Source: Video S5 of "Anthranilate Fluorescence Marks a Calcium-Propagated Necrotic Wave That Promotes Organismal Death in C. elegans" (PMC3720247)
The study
The authors examine what happens in the body of the nematode Caenorhabditis elegans when it dies from old age or lethal stress, and test which cell death and signalling pathways are involved, mainly in the intestine.

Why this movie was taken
To follow calcium in the intestine of a living worm as it dies. The worm carries the ratiometric calcium indicator D3cpv, expressed only in the intestine (nhx-2 promoter), so the coloured band is the intestine. Colour codes the calcium signal (ratio of 535 to 480 nm emission is presumed); red means high calcium, and no colour key is shown. The anterior intestine is at the top. The text links this movie to killing with the oxidant tert-butylhydroperoxide (7%, 5 min, then imaged on an agarose pad); the caption says only that the worm is dying. Genotype is not stated, presumably the reporter strain with normal inx-16. Single panel, 100x magnification. Frame interval is 10 or 15 s (the methods give both); no clock or scale bar.

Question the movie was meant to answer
Does calcium in the intestine change as the worm dies, and if so, when and where along its length?

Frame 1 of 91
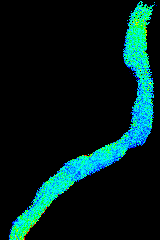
The worm's intestine is a tube of 20 large epithelial cells, mostly arranged in pairs around a lumen and coupled by gap junctions that include the innexin INX-16. From other work, these cells normally keep cytosolic calcium low with pumps such as SERCA. Roughly every 45-50 s in feeding animals they release a pulse through the IP3 receptor, starting in the posterior and sweeping forward to time defecation. D3cpv reports this because calcium binding brings its two fluorescent proteins closer, raising FRET and the emission ratio. The experiment asks whether lethal oxidative injury breaks this control, and whether any rise is local or passes from cell to cell. Sustained calcium overload can drive necrosis, for example through calpains.

For now the intestine still holds calcium fairly low: the ratio is low to intermediate along its length, with no sharp front between neighbouring cells. The mid-intestine is lowest, while the most anterior cells and the posterior end of the visible stretch sit slightly higher. The anterior excess could be an early loss of control or just regional variation; one frame cannot decide. The thin high-ratio rims are probably misregistration or weak signal at the tissue edge, not calcium entering there.

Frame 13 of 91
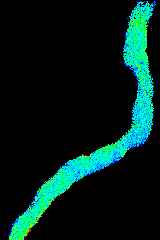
The most anterior intestinal cells are unsteady rather than overloaded. Their D3cpv ratio jumps down and up between successive frames, only 10-15 s apart, by up to about a sixth of the display scale. The jumps are strongest in the front half of the anterior block, weaker in its rear half, and absent from the next stretch back. They could be calcium spikes too brief for this sampling to follow, with release and SERCA clearance both still working. A still active pharynx or head, shifting tissue between the two emission exposures, could give the same result, although the outline of the gut stays put. Either way the front of this worm is probably still active. Nothing comparable appears in the posterior cells, where a defecation wave normally starts.

Beneath the jumps, the average anterior level shows no clear trend. The cells farther back, from the second stretch to the posterior end, edge upward very slightly and smoothly. That could be the first weakening of calcium clearance, or gradual bleaching of the donor protein, which would also raise the ratio.

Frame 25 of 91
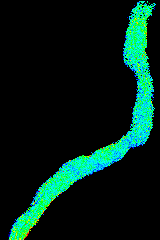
The whole visible intestine is now slowly losing ground against calcium, while the unsteadiness of the anterior cells dies away. The D3cpv ratio rises smoothly and by a similar small amount nearly everywhere over these 2-3 min, from the anterior block through the bend to the posterior end. No front passes along the tube, and the cells at the bend simply remain the lowest.

In the anterior cells, the jumps between frames shrink until successive frames nearly agree. If those jumps were brief calcium spikes, the release machinery is falling silent. If they came from a pumping pharynx or moving head, that activity is stopping. The movie does not tell which, but something active at the front of the worm is ending as the general rise continues.

A rise shared by such distant cells suggests a shared cause, probably leak from the ER or outside slightly outpacing oxidant-impaired SERCA and plasma-membrane pumps. Gap junctions could even out the cells, and donor bleaching could add a slow drift. Calcium is still well below overload.

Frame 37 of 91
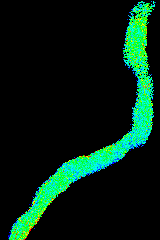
The anterior intestinal cells are beginning to pull ahead of a gut that is losing ground everywhere. Their D3cpv ratio climbs through the whole of this 2-3 min interval, now without jumping between frames, and gains nearly twice as much as the posterior cells. The second stretch and the bend almost pause in the first half, then rise faster in the second. The posterior cells keep climbing slowly and steadily. The cells at the bend stay lowest.

The idea of early failure at the front therefore gains support, although the difference is still modest. Acceptor bleaching or acidification would normally lower this ratio, so neither easily explains the rise. Donor bleaching could contribute to the slow climb shared by all cells, but would not readily make one region speed up.

Because distant cells climb together with no front, a shared cause such as oxidant-weakened pumps or leaky membranes remains likely. Spread through gap junctions could add to it but is not demonstrated. Calcium remains well below overload.

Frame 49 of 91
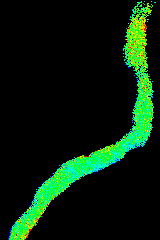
The anterior intestinal cells are now losing control of their calcium. Their D3cpv ratio climbs throughout the interval and about twice as fast in its second half, so intermediate-high values fill most of that block. With no wavering left, this strengthens the early-failure idea.

The cells just behind, down to the bend, also speed up but gain less, and the rate of gain falls off further toward the posterior. The level does not simply fall off backward: it is highest anteriorly and lowest around the bend, while the posterior cells, which started higher and keep creeping up, match the second stretch. The anterior-first acceleration is opposite to the posterior-first defecation wave. A weakening shared equally along the gut can no longer explain everything: the anterior cells are either more damaged, perhaps by swallowed oxidant, or more excitable.

The acceleration probably means that calcium is promoting its own release through IP3 receptors, or that pumps are failing. Spread through INX-16 junctions fits the graded speeding-up, but no sharp front has crossed from cell to cell, so staggered, independent failure remains possible.

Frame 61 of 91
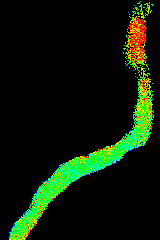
The most anterior intestinal cells have now gone into calcium overload. Their D3cpv ratio climbs until late in the interval without recovering, nearing the top of the scale in the front half of the block and then, about 30-45 s later, in the rear half. A rise held for minutes suggests that release and entry now outrun SERCA and plasma-membrane pumps. IP3-receptor feedback probably adds to this, and calpain activation becomes plausible, though neither is shown here.

The cells behind follow later: high values appear first at the end nearest the overloaded block, then farther back toward the bend. Beyond the bend the gain is about half as large and looks like a continuation of the slow gut-wide rise. The ordered advance ahead of the bend strengthens the case for spread through INX-16 junctions, carrying calcium or IP3; in other work the death fluorescence that marks this necrosis needs INX-16 to pass from cell to cell (PMC3735983). It takes minutes, whereas a defecation wave crosses the gut in seconds. Staggered failure of unequally damaged cells still fits, because the weak signal between the block and its neighbours hides any crossing.

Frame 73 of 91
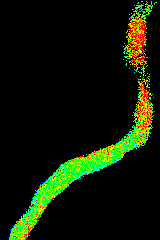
The calcium overload has now reached the second stretch of intestine, while the anterior cells show no recovery. Their D3cpv ratio stays near the top of the scale, so any further rise there would be hidden. Behind them, the ratio climbs first in the front part of the next stretch, then progressively backward, until high values reach the bend by the end. The cells just past the bend remain much lower, leaving a steeper boundary than before.

This continued front-to-back order over minutes favours a slow wave, probably calcium or IP3 passing through INX-16 junctions and triggering release in each next cell. Without junction-blocked worms, graded vulnerability is not excluded. The signal between the two high stretches has thinned further, so the crossing itself remains unseen.

Beyond the bend, low values become scarcer along the whole visible tube. That mild, nearly uniform rise runs ahead of the boundary, so a shared weakening of pumps or membranes probably operates alongside any spread.

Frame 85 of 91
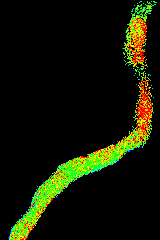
The calcium overload has now filled the stretch of intestine ahead of the bend and is pushing into the bend itself. The D3cpv ratio in that stretch nears the top of the scale over the first two-thirds of the interval, then rises more slowly, and the cells at the bend climb to high values. This timing again fits calcium or IP3 passing through INX-16 junctions and triggering release in the next cells, with graded vulnerability still possible.

The steep boundary at the bend persists. The narrow segment just past it does rise to intermediate-high values, but hardly faster than cells well behind it, so its gain belongs mostly to the slow gut-wide climb and does not show the wave arriving there.

The anterior cells stay high but ease from their peak, clearly in the front half of the block and more weakly in the rear half. That probably reflects draining calcium stores, or acidification or acceptor loss lowering the FRET signal; true recovery seems less likely but cannot be excluded.

The continuing rise farther back, with no front, supports a general weakening of calcium clearance alongside the spread.

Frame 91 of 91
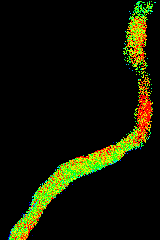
The wave of calcium overload now has a falling back edge, while its front is held near the bend. Over these last 60-90 s the anterior cells' D3cpv ratio keeps slipping, faster in the front half of the block than in the rear half. The front end of the next stretch may be starting to ease too, while the cells just ahead of the bend stay near the top of the scale. The decline so far follows the same front-to-back order as the rise.

Emptied stores or loss of calcium could explain it. So could cytosolic acidification, acceptor loss or blue fluorescence from failing gut granules, all of which lower the ratio, so this is not proof of recovery.

The cells at the bend still gain a little and the narrow segment just past it holds roughly level, so the steep boundary remains. Farther back the gut has not stopped: its ratio keeps climbing at the same slow pace as before, to intermediate-high values, though not to overload. That climb occurs beyond a stalled front, so it is probably a separate, shared failure of clearance. The sequence ahead of the bend fits spread through INX-16 junctions, but only blocking them would separate this from graded vulnerability.

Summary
Intestinal cells normally keep cytosolic calcium low with pumps and release it in brief IP3-receptor pulses, and innexin gap junctions couple neighbouring cells. Here that control fails in two overlapping ways. Times are ranges, because the frame interval is 10 or 15 s. First, the D3cpv ratio creeps up along the whole visible gut almost from the start and never stops: cells beyond the bend go from about a quarter or a third of the display scale to about two-thirds, with no front. Second, a front-to-back wave rides on this rise. For the first 4-6 min the anterior cells' ratio jumps from frame to frame, then steadies. From about 6-9 min they climb ever faster, nearing the top of the scale around 10-15 min. The cells behind follow in order, with high values nearing the bend by 12-18 min and filling the stretch ahead of it by 14-21 min. The anterior ratio eases late while the front is held near the bend, until the movie ends at 15-22.5 min. Spread through INX-16 junctions fits the order ahead of the bend but is not demonstrated; in other work, spread of death fluorescence depends on INX-16 (PMC3735983).

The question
Partly answered. Intestinal calcium very probably rises as this worm dies. Frames 1 and 25 show low to intermediate ratios, with a small gut-wide gain between them; frame 49 shows the first strong anterior rise, and frame 73 anterior overload with high values reaching toward the bend. In frame 91 the cells just ahead of the bend are highest and the anterior cells are declining. The steep rise runs from anterior to posterior over minutes. The gut beyond the bend gains more slowly, with no travelling order, and does not reach overload by the end. Donor bleaching could add to that slow part. The movie does not mark the moment of death or when oxidant was applied, so the timing relative to death stays open. One worm cannot show cause. Graded vulnerability remains possible, and so does a trigger from body wall muscle, whose contraction runs front to back and precedes death fluorescence in worms killed with the same oxidant (PMC5863043).

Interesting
1. The anterior ratio falls late while cells farther back stay high. Stores may be emptying, or acidification, acceptor loss or blue fluorescence may be lowering the ratio. Another worm killed with the same oxidant acidifies from front to back (Video S6), so acid is a serious candidate. The fall is fairly certain, its cause is not. Separate donor and acceptor traces, a calcium-insensitive control and a pH reporter would tell.

2. The boundary at the bend sharpens by frame 73 and stays steep to the end, while cells beyond it keep rising slowly. Weaker coupling or more resistant cells could hold the wave there, though the movie may simply end too soon. Moderately sure. Longer recordings of straight worms, with and without INX-16, would test this.

3. Early jumps between frames are confined to the anterior cells and fade by about frame 25. They could be brief calcium spikes or a pumping pharynx or moving head disturbing the two exposures. That they occur and stop is fairly certain, their cause is not. Faster imaging of both channels at once, with transmitted light, would tell.

4. Valid signal thins at the anterior tip and between the two high stretches as the ratio rises, and partly returns at the tip as the ratio falls. Higher FRET dimming the donor below a detection limit would explain this better than permanent leakage of reporter, though leakage is not excluded. Moderate confidence. Raw donor images and a membrane-impermeant dye would help.

